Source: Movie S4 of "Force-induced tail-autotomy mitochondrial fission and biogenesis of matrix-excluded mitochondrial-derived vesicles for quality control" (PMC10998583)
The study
The authors use an optogenetic tool to apply pulling force to mitochondria inside living cultured cells, and test how force and its duration affect mitochondrial shape and dynamics.

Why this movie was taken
It is the sustained-force condition, paired with another movie in which the cell receives a single 200 ms light pulse. A COS-7 cell expresses iLID-tdTomato-Omp25, which sits on and marks the outer mitochondrial membrane, and KIF5A-GFP-SspB, a truncated kinesin motor that cannot bind its normal cargo. Blue light makes iLID and SspB bind, recruiting the motors to mitochondria. The single greyscale panel shows mitochondria (presumably the tdTomato signal). Printed clock 0 to 600 s; about 6 s per frame if evenly spaced. According to the text, the first 300 s are before stimulation and intermittent blue light (200 ms pulses at 1 s intervals) is given from 300 to 600 s; a "+blue light" label is present in the last frame. Scale bar 10 µm.

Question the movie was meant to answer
Do the shape, behaviour and overall arrangement of mitochondria differ between the period before light and the period of sustained pulling, and if so, how?

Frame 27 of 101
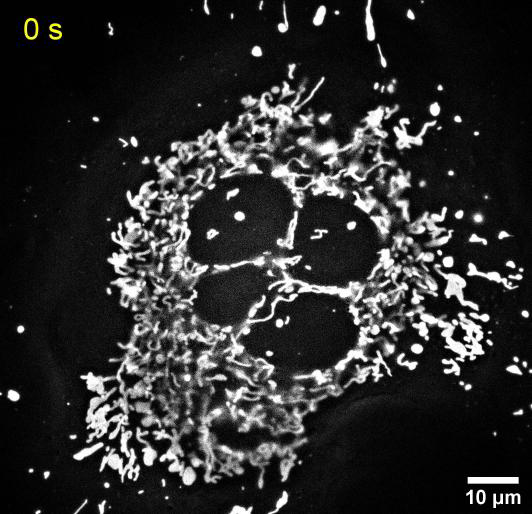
Mitochondria in this COS-7 cell sit at a balance between opposing forces and between opposing membrane events. In mammalian cells generally, kinesin-1 carries them along microtubules toward the periphery and dynein carries them back, while Drp1-driven fission and mitofusin/OPA1-driven fusion set their length. Here iLID-tdTomato-Omp25 coats the outer membrane, and the truncated KIF5A, unable to bind its normal cargo, should stay off mitochondria until blue light joins iLID to SspB. The recruited motors would then pull outward toward microtubule plus ends, testing whether sustained force stretches, divides or relocates the organelles.

At 0 s, before light, most mitochondria are gathered around the nuclear region as a dense mesh of short, curved tubules with some loops. Four dark nuclear profiles suggest a multinucleate cell or a deeply lobed nucleus, and thin mitochondria thread the cytoplasm between them. Small mitochondria over the profiles probably lie above or below the nucleus. Toward the mesh's margins many mitochondria are thicker or rounded, and isolated ones lie farther out, so the starting network is already partly fragmented. Those outliers may reflect ordinary transport, slight binding in the dark, or neighbouring cells; one frame cannot say. The outer cytoplasm is otherwise sparsely occupied, leaving room for outward displacement to show.

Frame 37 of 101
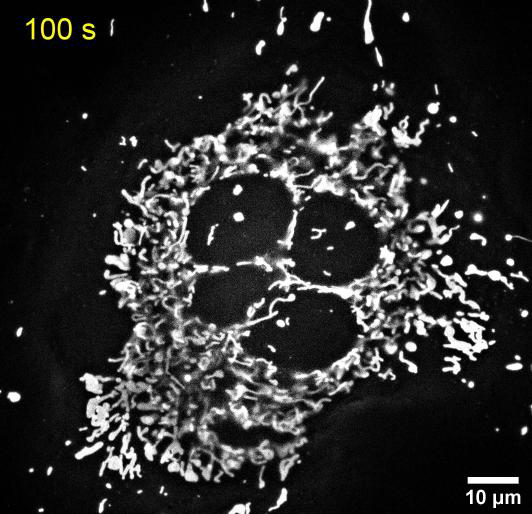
Before blue light, the mitochondria keep remodelling locally while the network as a whole holds its place. From 0 to 100 s the perinuclear mesh keeps nearly the same boundary, and the share of mitochondrial area lying far from the nuclei stays at about 15%, so any KIF5A bound in the dark is producing no obvious net outward pull. Ongoing dark recruitment is therefore a weak explanation for the outlying mitochondria as a group.

Individual organelles still change shape within tens of seconds. Beyond the right margin, an isolated rounded mitochondrion draws out a thin tail about 4 µm long by 30 s, shortens it, and extends it again by 80 s while its body stays put, so motor-like pulling on single mitochondria exists without light. A small looped mitochondrion over one nucleus opens into a narrow rod by about 50 s, and a curved tubule between the two lower nuclei partly straightens by about 70 s. At the mesh's right margin, a broad mitochondrion gives way to thinner, branched elements. Endogenous motors, cytoskeletal movement and membrane relaxation probably contribute. Gaps in the threads between nuclei could be fission or tubules leaving the focal plane, so thinning or straightening alone will not demonstrate light-induced force later.

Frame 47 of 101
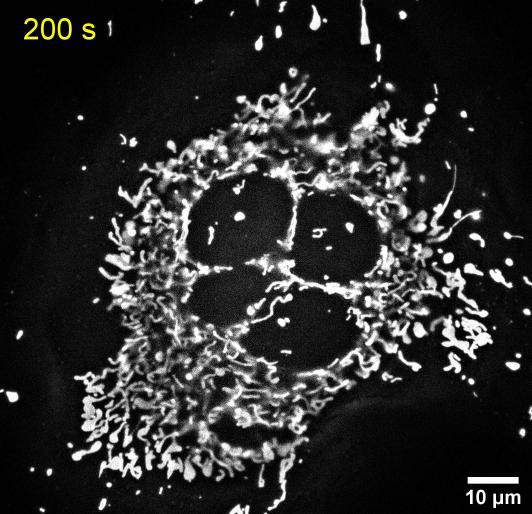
The mitochondria continue to draw out thin tubules locally before blue light, although the network as a whole still keeps its place around the nuclei. At the mesh's right margin, short branched mitochondria send fine processes several micrometres into the cytoplasm: one lengthens from about 140 s and reaches a rounded mitochondrion by 180 s, while a second becomes a long, thin tubule between 180 and 200 s. In other COS-7 and mammalian cells, endogenous KIF5B pulls similar tubules out along microtubules (PMC7478960), so normal transport is the likely cause here. A little KIF5A bound in the dark could also contribute, so dark recruitment remains possible for individual organelles.

Elsewhere, a broad mitochondrion at the lower-left edge gives way to narrower, beaded tubules by about 150 to 170 s. Below the mesh, two separate mitochondria come to form an apparently continuous strand by about 160 s, by fusion, stretching or overlap. Any light effect must therefore exceed this baseline in extent, frequency or coordination across the cell.

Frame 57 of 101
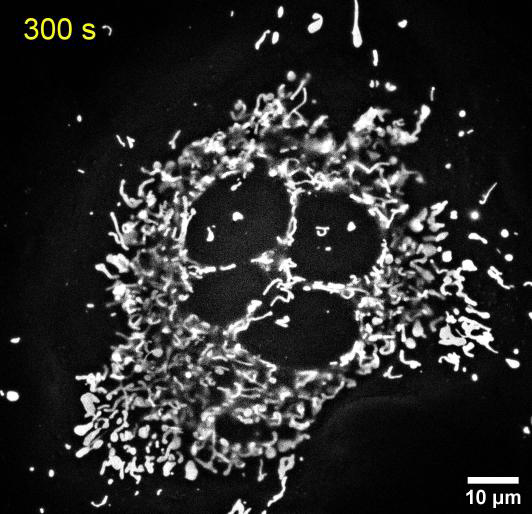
The cell reaches the end of its dark period with the perinuclear network still in place, while two thin tails drawn out at the right margin are cut off from their bodies. The shorter process parts from its base between 220 and 230 s and survives as a free mitochondrion, which curls and lies as a rod near its starting place at 300 s. The longest tubule is still attached at 250 s; at 260 s its outer part is separate and the base is a short stub, and by 280 s a compact body lies where the free tail was, probably that tail rounded up. Scission of a tail from a mitochondrial body therefore happens without applied light, probably by Drp1-driven fission of a thinned, pulled membrane, although this marker does not report Drp1.

Between the lower nuclei, a long wavy mitochondrion persists to 290 s and appears as shorter pieces at 300 s. Toward the lower-left margin, several finger-like mitochondria become bean-shaped over the same step. That one step contains about as much change as 40 s of earlier imaging, so it may cover a longer pause than the clock suggests. With no light label, I would treat this as the baseline endpoint: local remodelling and occasional tail loss without net outward relocation.

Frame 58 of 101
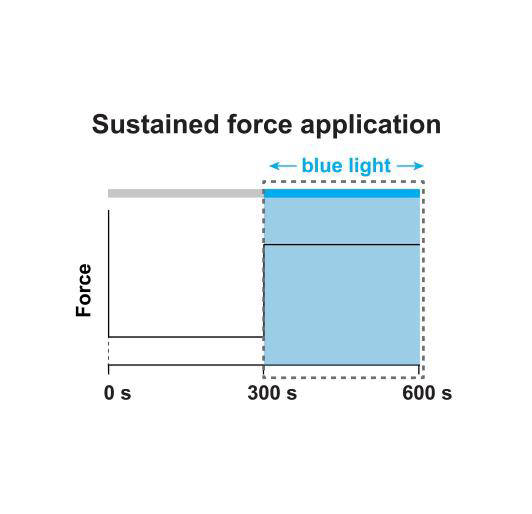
The cell is about to move from its own force balance to sustained motor pulling, but this frame shows only the protocol, so no mitochondrial response can be read yet. The diagram draws force stepping up at 300 s and holding to 600 s. The pre-light level sits above the base line, perhaps to acknowledge forces already present, which would fit the tubules drawn out in the dark.

The flat plateau is plausible because, in other work, light-activated iLID takes tens of seconds to revert in the dark. Pulses every second should therefore keep SspB-tagged KIF5A bound to Omp25-marked membranes between flashes. The plateau is nevertheless intended force, not a measurement: real tension probably builds over seconds as motors accumulate, then varies with microtubule access, dynein opposition and tethering. Coordinated outward displacement or stretching after 300 s would support recruited pulling; continued local remodelling alone would not.

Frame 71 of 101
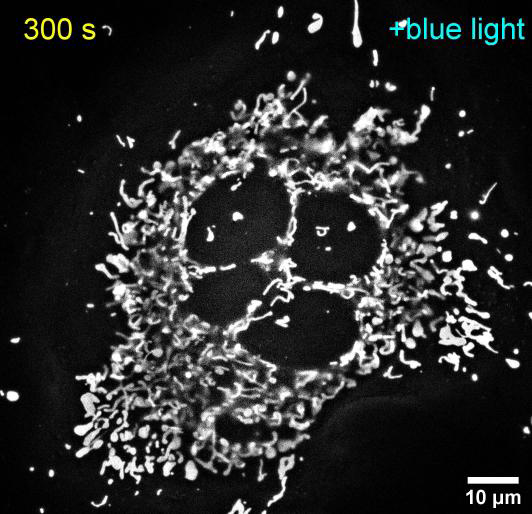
The mitochondria stand at the threshold of stimulation, and this frame sets the starting shape from which pulling must be read. The image labelled 300 s with the light on is the same image already shown as the last dark one, so it cannot say whether the mitochondria respond at once or after a delay. In other cells, iLID captures its SspB partner with a half-time of about 5 s (PMC10393062), so any lag beyond that would probably reflect motors accumulating, finding microtubules and outpulling dynein and tethers.

Many mitochondria start slack, which makes tension easier to recognise later. Kinked, zigzag tubules lie beside the upper right nucleus and between the lower nuclei, and curled ones fill the mesh. Sustained pulling should straighten or thin these if their other ends are held, or carry them outward whole if they are free. The short, thick mitochondria at the lower-left and right margins face open cytoplasm, while those threaded between nuclei may be confined. The rods and beads already present cannot be attributed to the light.

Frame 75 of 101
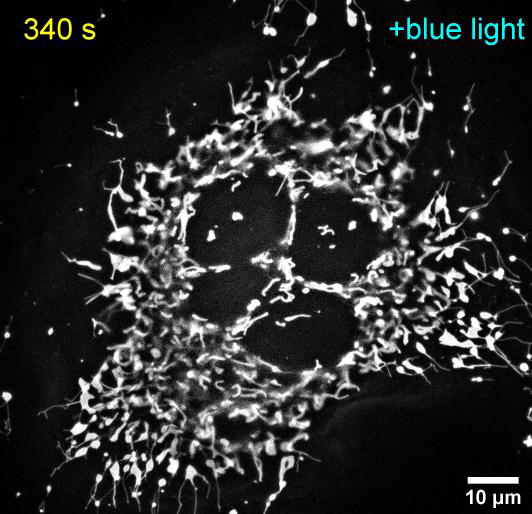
Recruited kinesin is now probably pulling on mitochondria throughout the cell, and they yield mainly by sending out thin membrane tubules. By 310 s some ends at the right and lower-left margins are tapering; by 320 s short processes appear, and by 330 to 340 s many reach several micrometres, some around 10 µm. They point away from the nuclei on nearly every side. The summed length of mitochondria far from the nuclei nearly doubles between 300 and 340 s, whereas it stayed within a few percent through the dark period. Growth of several micrometres in tens of seconds fits kinesin-1 stepping against load.

Even thick mitochondria facing open cytoplasm are not carried outward whole: most bodies stay near their starting places and become tadpole-shaped or angular. Motors probably concentrate at tubule tips while drag, dynein or tethers hold the bodies, and several tubules from one body suggest pulling along several microtubules. Mitochondria between the nuclei change less, although one over the lower nucleus stretches into a thin rod. Omp25 cannot show whether inner membrane and matrix enter the tubules.

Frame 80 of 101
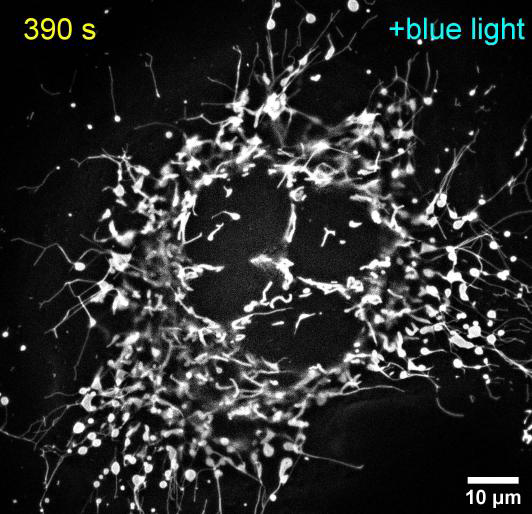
Sustained motor pulling now reshapes the mitochondria well beyond the initial tubulation: tubules keep lengthening, the bodies behind them condense into rounded beads, and the first tails break away. Along the left margin, tips advance roughly 10 µm in 50 s. That average, about 0.2 µm/s, is below unloaded kinesin-1 speeds reported elsewhere, as expected for motors working against membrane tension and drag. At the upper left, a long tubule attached at 370 s appears at 380 s only as a separate outer piece, with its body left behind. The piece keeps moving outward at about 0.3 to 0.5 µm/s, so its motors probably remained on the tail and scission freed it from the body's drag. Many tubules kink or branch, probably because motor groups follow curved or crossing microtubules.

At the lower-left and right margins, tadpole-shaped mitochondria give way to spheres, several with no visible tubule. Membrane drawn into tubules, pearling or fission could produce this, as could osmotic swelling or light stress; this movie cannot separate them. The mesh also opens beside the nuclei, suggesting that force reaches inner mitochondria, though some may have left focus. Mitochondria threading between the nuclei largely hold their place, so the response remains tubulation and fragmentation more than wholesale relocation.

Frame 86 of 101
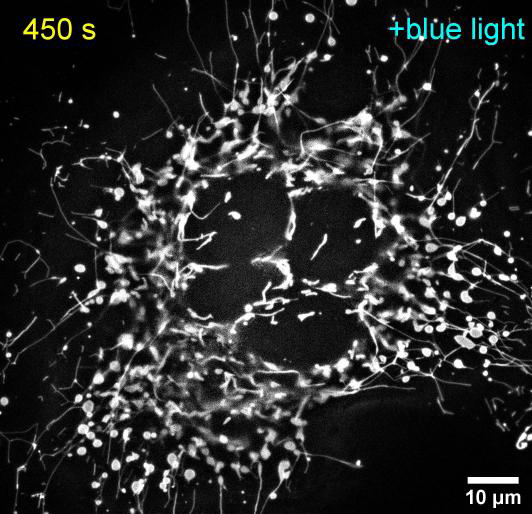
Sustained pulling now reaches deeper into the network, while mitochondria at its margins divide into long tubules and stationary beads. From about 420 s, thin tubules run out of the mesh beside the right-hand nuclei and arch through its upper part, so inner mitochondria are yielding later than the exposed ones. The thick bundle threading between the two right-hand nuclei, continuous at 390 s, breaks into several pieces between 400 and 450 s, so confinement there delays the response without preventing it. A bent mitochondrion over the right nucleus also straightens by 450 s, but similar opening occurred in the dark.

At the right margin, most spheres barely move for 60 s while tubules extend past them. They have probably lost their motor-bearing tubules to scission, or are held by tethers or drag. Short, thin pieces now lie in the outer cytoplasm at the upper left and far right, as expected if broken tubules travel outward more readily than bodies. Drp1 or tension alone could sever them. One lower tubule instead stalls and gains a bead at its tip, perhaps where its microtubule track ends.

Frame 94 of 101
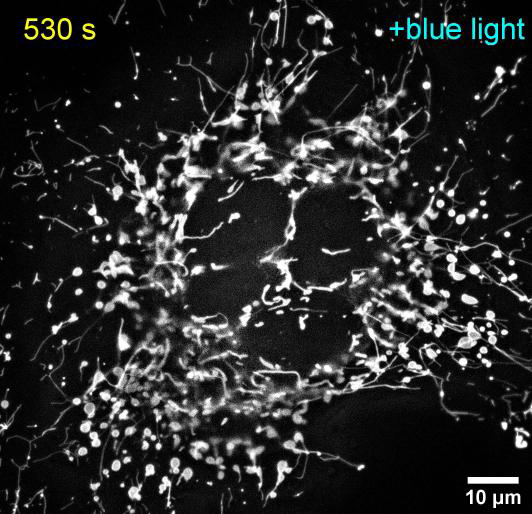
Sustained pulling now does less to lengthen tubules and more to break the network into pieces. Many long tubules shorten or disappear, on the left margin from about 460 s and at the upper margin from about 500 s, leaving short rods and commas scattered in the outer cytoplasm. The total length of mitochondria in the outer cell levels off near 490 s while the number of separate pieces keeps rising. The long upper-right tubule gives way between 510 and 520 s: its outer part moves away, a stump stays with the body, and small fragments lie between. Scission, perhaps Drp1-assisted, followed by kinesin transport would explain this, though some tubules may leave focus or recoil after motors detach. Extension has not stopped: one lower-right tubule turns and gains several micrometres by 480 s.

Over the upper-left nucleus, a thin mitochondrion separates into a bead and a rod by about 480 s, while a neighbouring rod meets a globule at 490 s, looks joined until about 520 s, and is apart again at 530 s. That is a brief contact, perhaps transient fusion or mere overlap. Most marginal spheres stay put, some with brighter rims, as expected for outer membrane around a swollen interior. The core remains around the nuclei, so fragments disperse more than the whole network relocates.

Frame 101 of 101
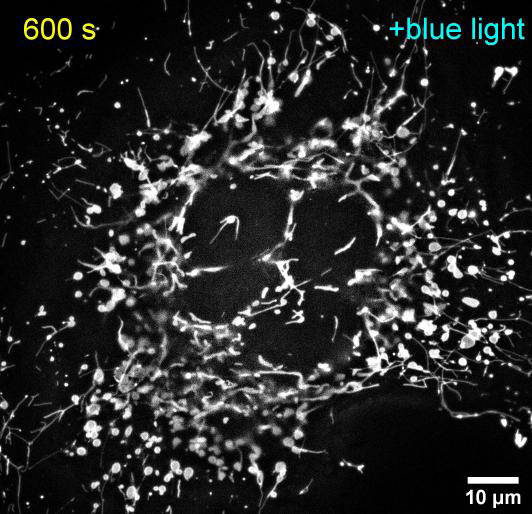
Sustained force continues to fragment even the sheltered mitochondria, while the tubes it makes are drawn out, cut and lost. What remains between the two right-hand nuclei separates further, leaving an isolated rod by about 560 s, and a thin thread over the lower nucleus comes free and curls into a hook at about the same time. At the right margin, wavy mitochondria facing the nuclei give way to rounded bodies by 580 s, though focus may contribute.

The lower tubule loses its link to the mesh by 550 s but does not recoil. With its end bead held in place, its free end swings round and extends until the detached tubule is roughly 14 µm long at 580 s, so motors probably still pull on it. Only between 590 and 600 s does most of it vanish, leaving a short stub at the bead and a separate thin piece. Over the upper-left nucleus, the rod touches the globule again at 540 s, parts from its base near 570 s and folds into a hairpin, suggesting tension there was lost or redirected. Elsewhere tubulation continues.

Compared with the dark period, light brings widespread tubulation, beading and scattered fragments around a still-perinuclear core. Motor pulling probably drives this, but Drp1 involvement, light stress and reversibility remain untested here.

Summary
Mitochondrial shape and position in this COS-7 cell reflect a balance of motor pulling, anchoring and membrane tension, fission and fusion. In the dark (0 to 300 s), the mitochondria remodelled locally: some rounded, some separated, and a few drew out thin tubules, two of which were cut from their bodies by 230 and 260 s. The dense network nevertheless stayed around the nuclei. Blue light should join iLID on the outer membrane to SspB-tagged KIF5A, which then walks toward microtubule plus ends. By 310 to 340 s, mitochondria on nearly every side sent out thin tubules pointing away from the nuclei, while most bodies stayed behind. Tubules then lengthened, kinked and branched as many marginal bodies became spheres, and by 380 s a first long tail had separated and kept moving outward. From about 400 to 450 s inner mitochondria also yielded. After about 460 s many long tubules shortened, broke or disappeared, leaving short pieces in the outer cytoplasm; some cut tubules kept extending. By 600 s the core was looser but still perinuclear, surrounded by spheres, fragments and continuing tubules. Pulling probably starts this sequence, with scission, perhaps Drp1-assisted, following.

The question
Yes, the two periods differ. Before light, short curved mitochondria and some rounded ones change locally while their arrangement holds (0 and 300 s). Under light they become long thin tubules, spheres and scattered fragments, and mitochondrial membrane spreads into formerly sparse cytoplasm (310 to 340, 450 and 600 s). Separate pieces number about 110 to 130 in the dark and about 300 at the end, and the share of mitochondrial area far from the nuclei rises from about 16% to 22%. Much of the network remains perinuclear, so this is tubulation and dispersal of pieces more than wholesale relocation. Thin tails also detach in the dark, so light makes such breaks more widespread instead of introducing a new kind of event. The movie answers clearly for this cell that shape and arrangement change. It answers only partly for behaviour and cause: fission, fusion and focus loss are hard to separate, and there is no light-only control, motor signal or recovery period. In the study's single-pulse movie, tubules also shoot out but most withdraw within about 100 s, which supports sustained pulling as what keeps the network drawn out here.

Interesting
1. Marginal spheres stay nearly still while tails extend, break off and move outward, and some spheres have brighter rims. Motors may draw outer membrane away from a tethered or swollen matrix, then carry off the severed tail. The immobility and tail loss are clear, but the mechanism is uncertain. Imaging matrix and inner-membrane markers with Drp1 and KIF5A would test it, alongside light without SspB motors to check for light damage.

2. Mitochondria between the nuclei hold for about the first 100 s of light, then break up in places: the right-hand bundle by 450 s and a strand near the upper-left nucleus by 480 s. Confinement, tethering or fewer suitable microtubules could delay them. I am moderately sure of the delay. Volumetric imaging with labelled microtubules, and light restricted to that region, would separate poor motor access from resistance.

3. Thin tubules form branched arrays, especially at the lower-left margin, from about 350 s and still at 600 s. They could trace crossing microtubules, with motor groups splitting one membrane, or arise by tubule fusion; overlap is also possible. I am fairly sure of the pattern, not its origin. Fast imaging with labelled microtubules, and repeating it in mitofusin-deficient cells, would distinguish these.

